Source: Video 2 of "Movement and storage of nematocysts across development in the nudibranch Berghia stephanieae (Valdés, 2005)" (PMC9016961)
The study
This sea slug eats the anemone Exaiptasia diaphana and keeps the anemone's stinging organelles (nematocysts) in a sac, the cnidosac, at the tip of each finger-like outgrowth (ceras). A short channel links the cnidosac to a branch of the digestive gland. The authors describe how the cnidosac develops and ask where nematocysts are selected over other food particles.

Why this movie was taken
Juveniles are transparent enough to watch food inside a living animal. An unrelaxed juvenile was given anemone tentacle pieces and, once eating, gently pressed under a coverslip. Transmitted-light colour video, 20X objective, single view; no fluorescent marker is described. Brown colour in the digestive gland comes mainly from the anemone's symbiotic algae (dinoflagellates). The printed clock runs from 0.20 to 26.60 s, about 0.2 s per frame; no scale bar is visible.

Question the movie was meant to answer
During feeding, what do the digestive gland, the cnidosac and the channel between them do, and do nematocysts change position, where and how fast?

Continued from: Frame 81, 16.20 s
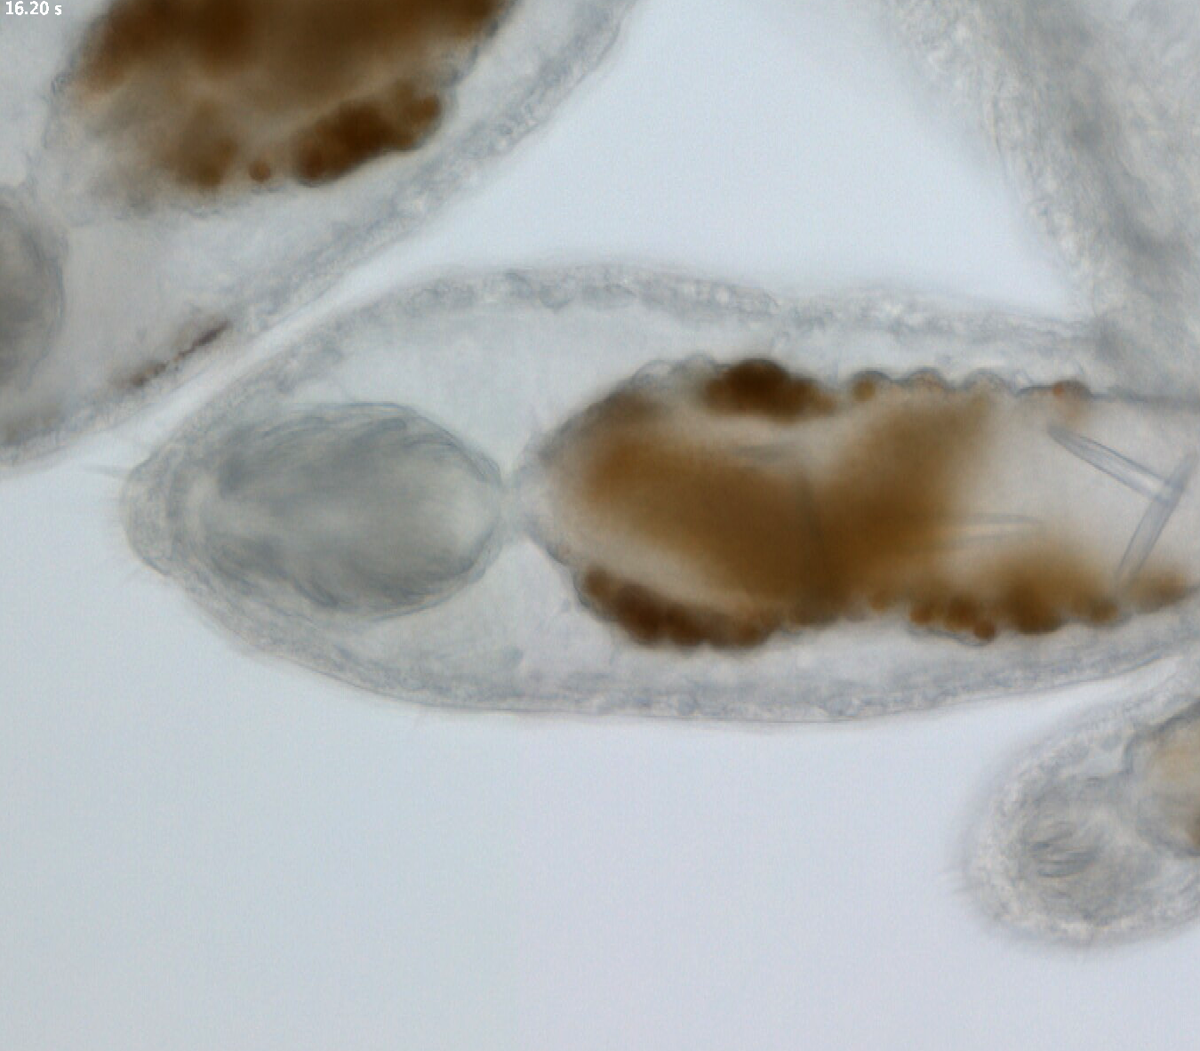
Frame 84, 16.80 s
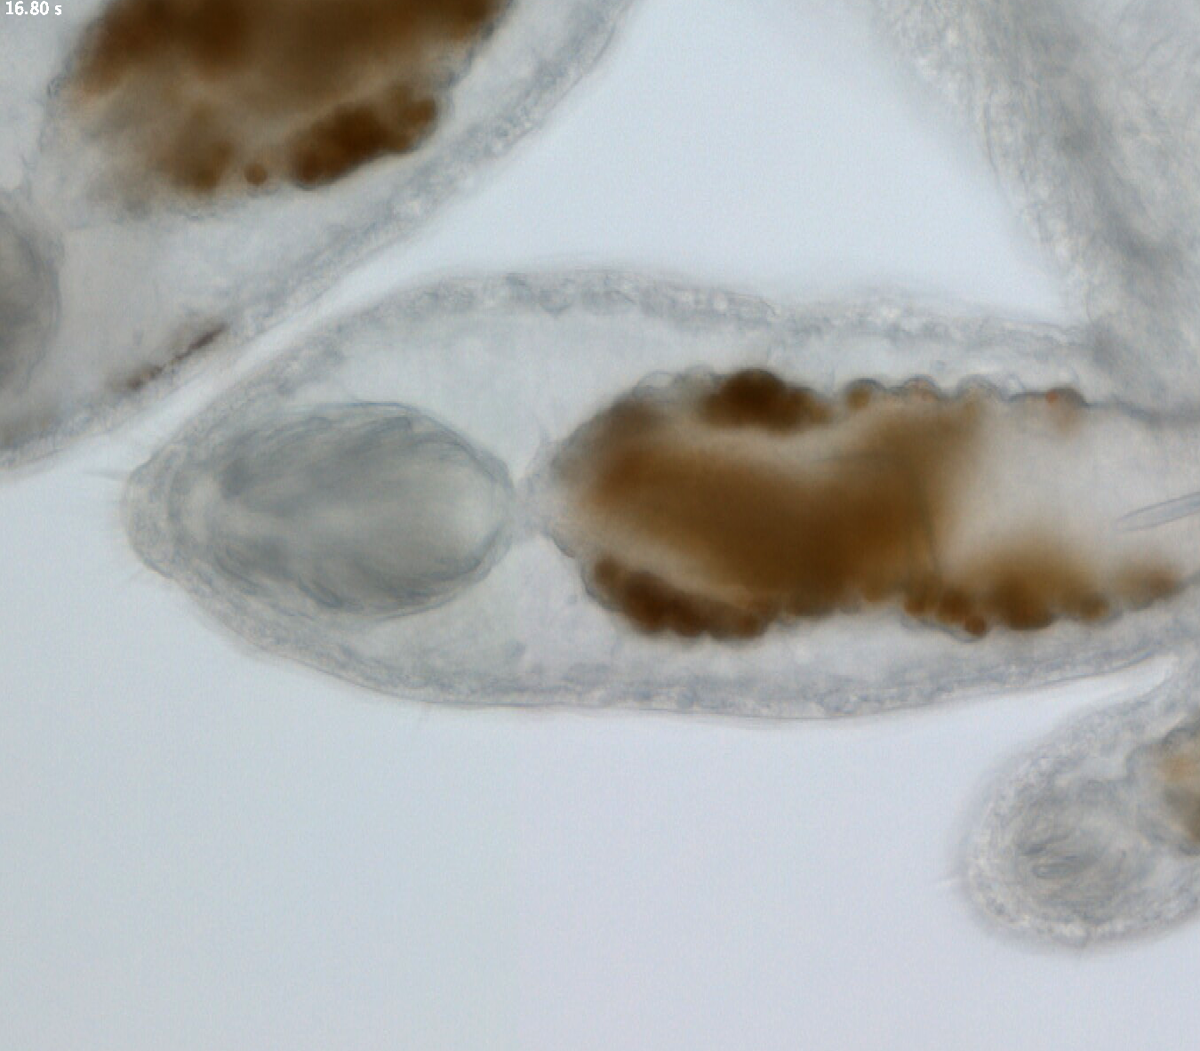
The distal gland is still contracting and is now clearing free nematocysts from its lumen toward the ceras base. The two stout capsules leave the view by 16.6 s. The slender axial capsule slips out of the algal mass and follows, gaining speed slightly and covering about one and a half visible lengths in 0.6 s. Even the upright capsule moves baseward, its faint outline crossing to the mass's basal edge, while the mass itself hardly shifts. Fluid is thus probably moving through or around the food, carrying slender capsules past it.

The gland's opposite walls draw closer and its blind end retreats slightly, pulling the cnidosac's base with it while the ceras tip stays still. The neck therefore seems to transmit tension, as during the earlier gentle pull, rather than opening. No capsule visibly passes it in either direction. The same contraction that probably delivered nematocysts at about 15.8 s now produces only visible backflow, suggesting that delivery was confined to a brief early phase.

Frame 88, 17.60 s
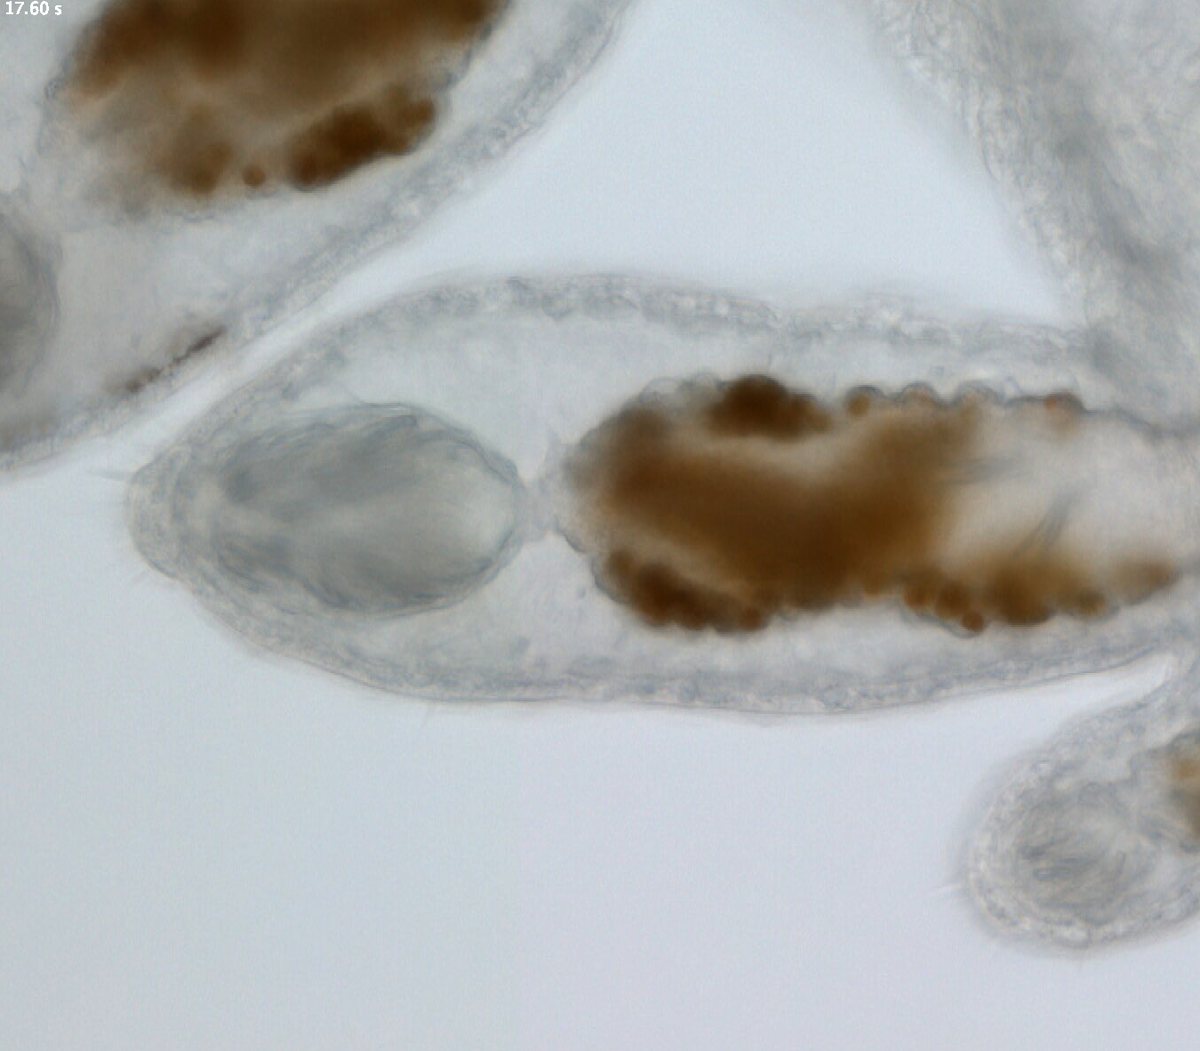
The distal gland is still contracting, and its backflow now flushes out nematocysts that had been hidden in the algal mass. The upright capsule emerges from the mass's basal edge by 17.0 s and resolves into at least two lying side by side. They travel more than one visible length baseward by 17.6 s, fairly steadily, with their mid-lumen ends leading, again as expected if flow is slower near the wall. A nearly horizontal capsule also begins to slip out, while the mass barely shifts.

The gland's opposite walls draw slightly closer, and its blind end retreats farther than the cnidosac's base does, so the gap between them widens. The ceras tip stays put, so the neck is probably being stretched, and nothing visibly passes through it.

Because the food can conceal several capsules, the fan's disappearance at 15.8 s does not show that most of it entered the cnidosac; some may have slipped into the mass and could be among those now leaving.

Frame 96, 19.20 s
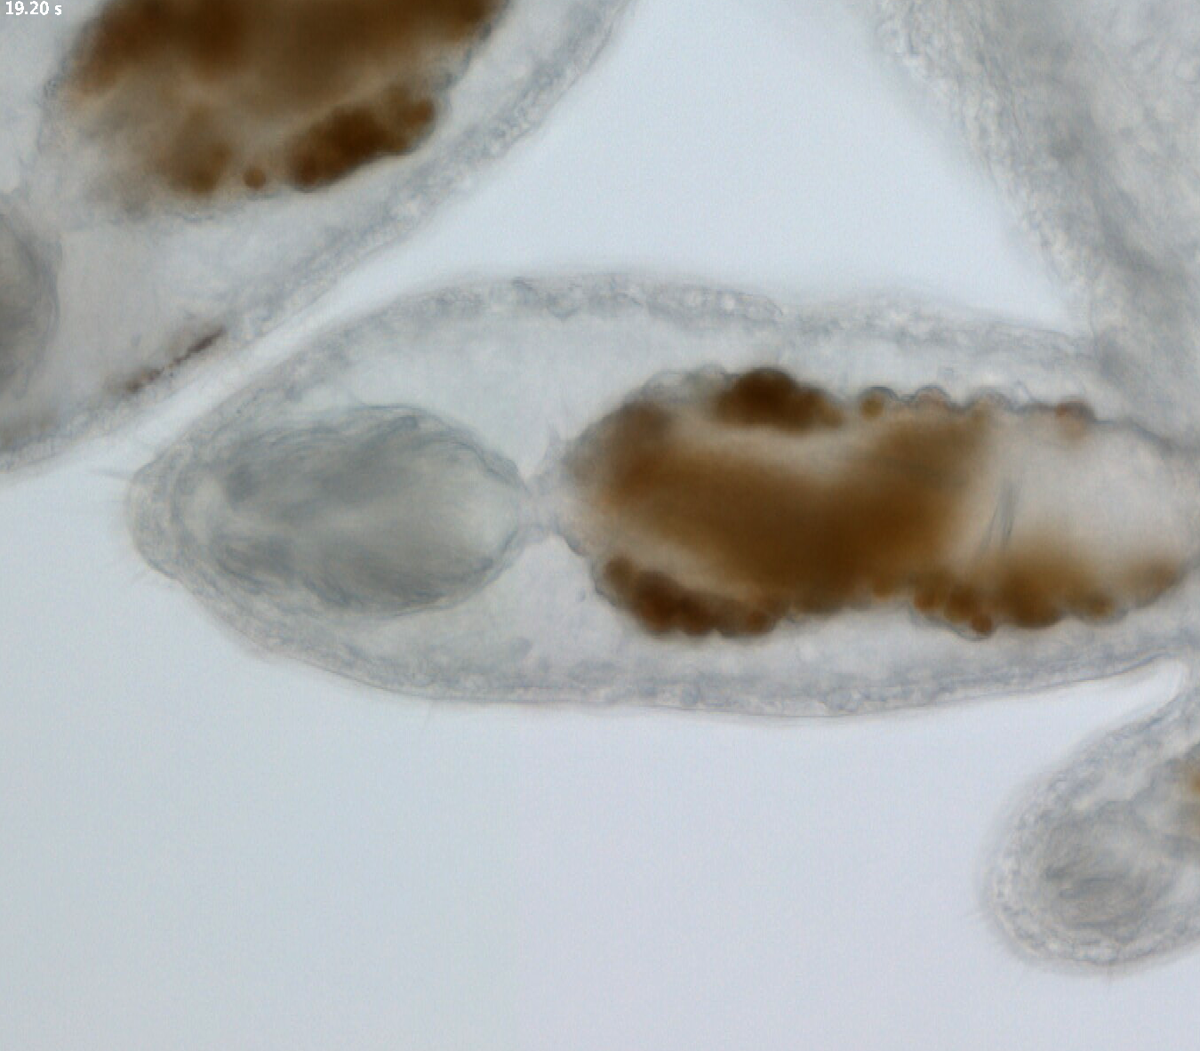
The distal gland ends its long contraction, pauses, then relaxes and begins to refill. The paired nematocysts finish drifting baseward by about 17.8 s and hardly move until 18.2-18.4 s. They then reverse, travelling nearly one visible length tipward by 19.2 s, with most of that after 18.6 s, and turning more upright as their mid-lumen ends lead. The nearly horizontal capsule that had begun to slip out is carried back into the algal mass, which barely shifts, so the food hides capsules again as flow reverses.

The gland's opposite walls move apart and its blind end edges back toward the cnidosac, shortening the stretched neck. Elastic recoil, or fluid pushed in from the base, could drive this, as in the first refill. The small neighbouring ceras shifts late in the interval while this ceras tip stays put, so body movement may contribute.

Nothing visibly crosses the neck, and the cnidosac's packing is unchanged. A full contract-and-refill cycle thus recurs, with visible delivery confined to one brief moment.

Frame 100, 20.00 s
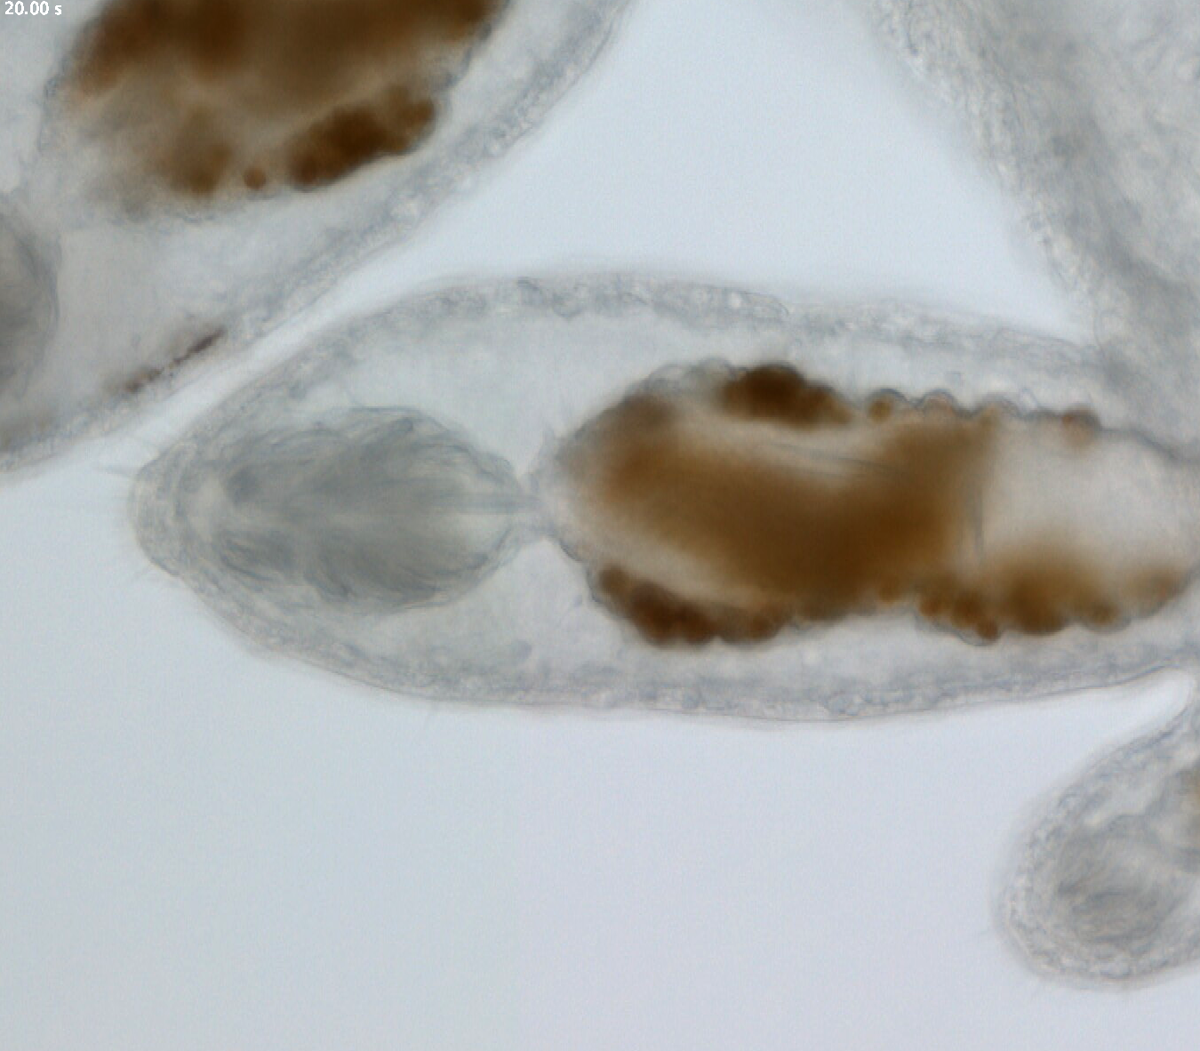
The refilling gland is now probably drawing nematocysts back out of the cnidosac, the reverse of delivery. At 19.8 s a slender capsule's rounded end appears inside the cnidosac's base, with clear lumen between it and the neck and nothing visible in the channel or the gland's end. By 20.0 s capsules lie straight through the neck, their ends reaching the gland. Capsules entering would have been expected on the gland side first, so the movement is most likely outward.

The cnidosac, swollen since the contraction near 16 s, shrinks over the same 0.8 s by about 3% in both width and length, while the gland's walls move apart. Expansion of the gland, recoil of the stretched cnidosac, or both, could therefore be pulling fluid out through the channel and carrying loose capsules with it. The first refill, from 3.8 s, drew nothing out, but no swelling or entry had preceded it. Capsules delivered near 16 s and not yet engulfed are likely candidates, though these cannot be matched to individuals.

Flow also arrives from the base. The paired nematocysts move about a third of a visible length tipward as they turn upright, and long, nearly horizontal capsules slide tipward out of denser algal material. No brown food visibly crosses. The small neighbouring ceras shifts too, so body movement may add pressure.

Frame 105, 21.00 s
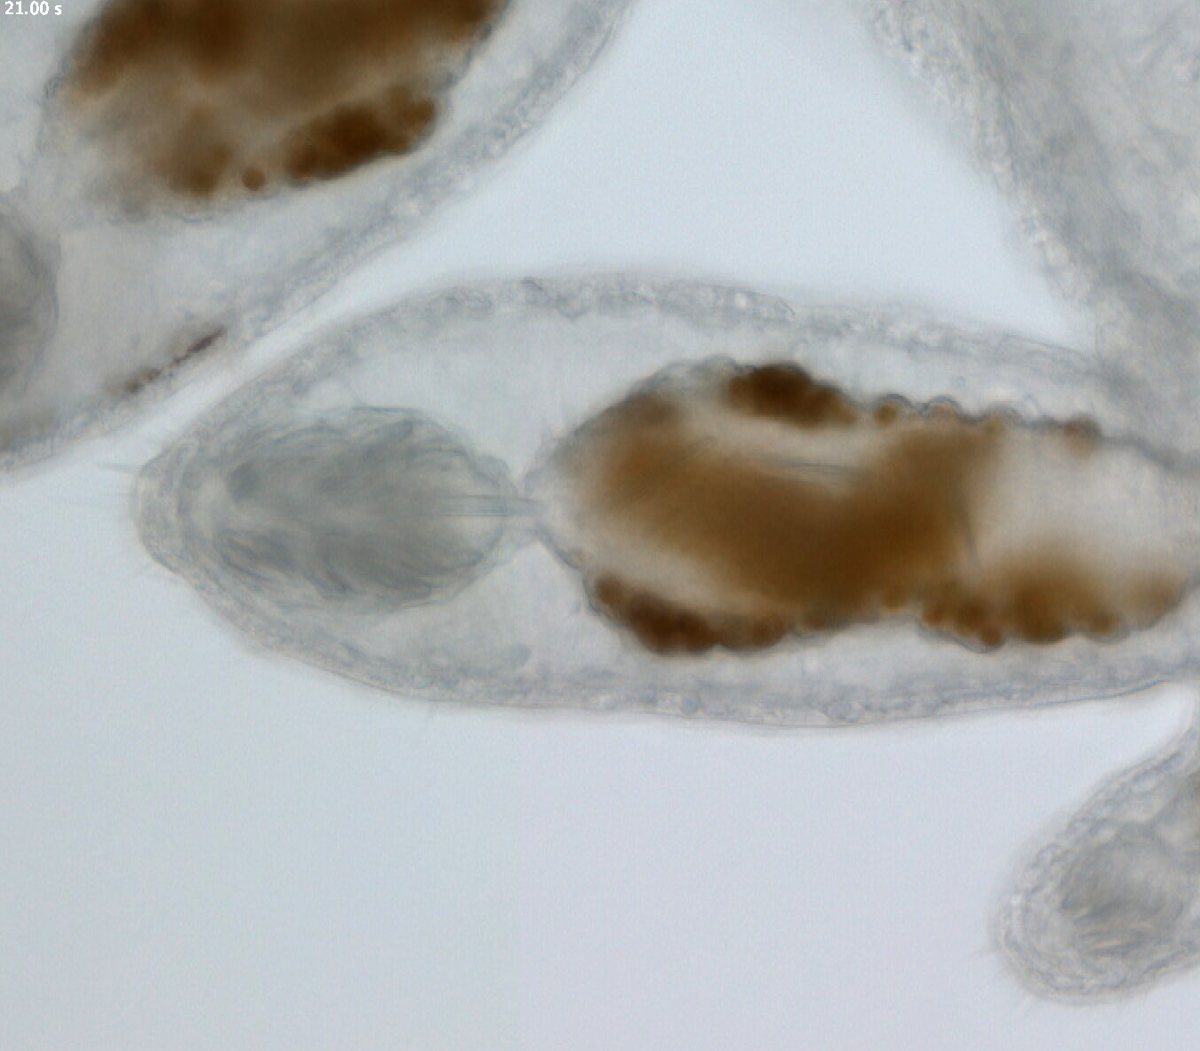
The gland has drawn at least one nematocyst out of the cnidosac, and another follows until it stops in the channel. By 20.2 s the capsules that spanned the neck at 20.0 s have cleared it, and a new slender outline extends from the neck into the gland's blind end. By 20.4 s it lies farther in, along the edge of the algal mass, where it stays. The shift is roughly one capsule length in 0.2 s, as abrupt as the entry near 15.8 s.

A second slender outline, one capsule or two side by side, was still inside the cnidosac at 20.2 s. Its rounded end slides toward the gland by about half a length in 0.8 s, and its deeper end follows, so the whole capsule is moving rather than coming into focus. By 21.0 s it lies through the neck with its end in the gland. The cnidosac goes on shortening by about another 3%, as expected if it is draining.

The gland widens slightly, and the paired nematocysts barely advance and mainly tilt. Slowing inflow, a snug channel or a hold on the capsule's far end could be what stops it. Capsules inside the cnidosac are therefore not yet secured, and entry alone does not amount to storage. No brown food is visible in the channel.

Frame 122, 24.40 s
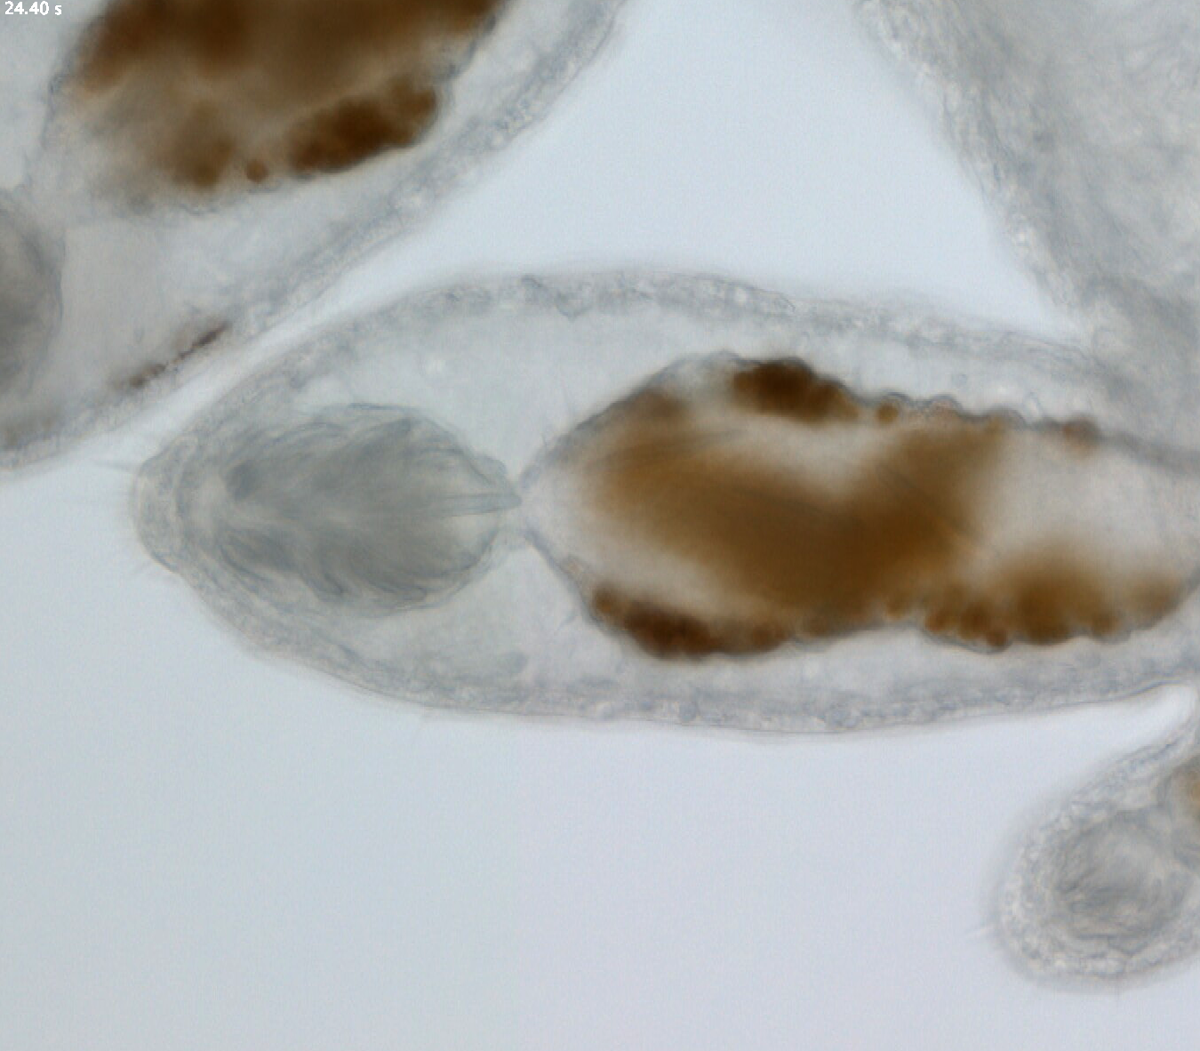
The nematocyst held in the channel stops moving outward and slowly turns back toward the cnidosac, while the distal gland stays full. Its end projects from the neck into the gland's blind end, reaching farthest near 21.4-21.8 s and holding almost still to about 22.6 s. It then creeps tipward, and by 24.4 s has drawn in to the neck. The return covers only about a sixth of a capsule length in nearly 2 s, while the cnidosac's base shifts far less, so the capsule is moving through the channel rather than riding with it.

This creep is tens of times slower than the abrupt crossings near 15.8 and 20.2 s. It comes without a squeeze: the gland widens slightly, its end tapers into the neck, and the cnidosac stops shrinking. The outward flow has therefore probably ended, and slight gland pressure, cilia or a pull from the cnidosac side could be easing the capsule back. Ciliated channels are known in some aeolids, but in Berghia the channel has only been inferred from sections (PMC6234619).

Farther back, the paired nematocysts slowly turn about 30° into the algal mass and the nearly horizontal ones fade into it, so stirring continues with little net flow. No brown food visibly crosses. The small neighbouring ceras's gland also extends tipward, hinting at shared pressure or body movement.

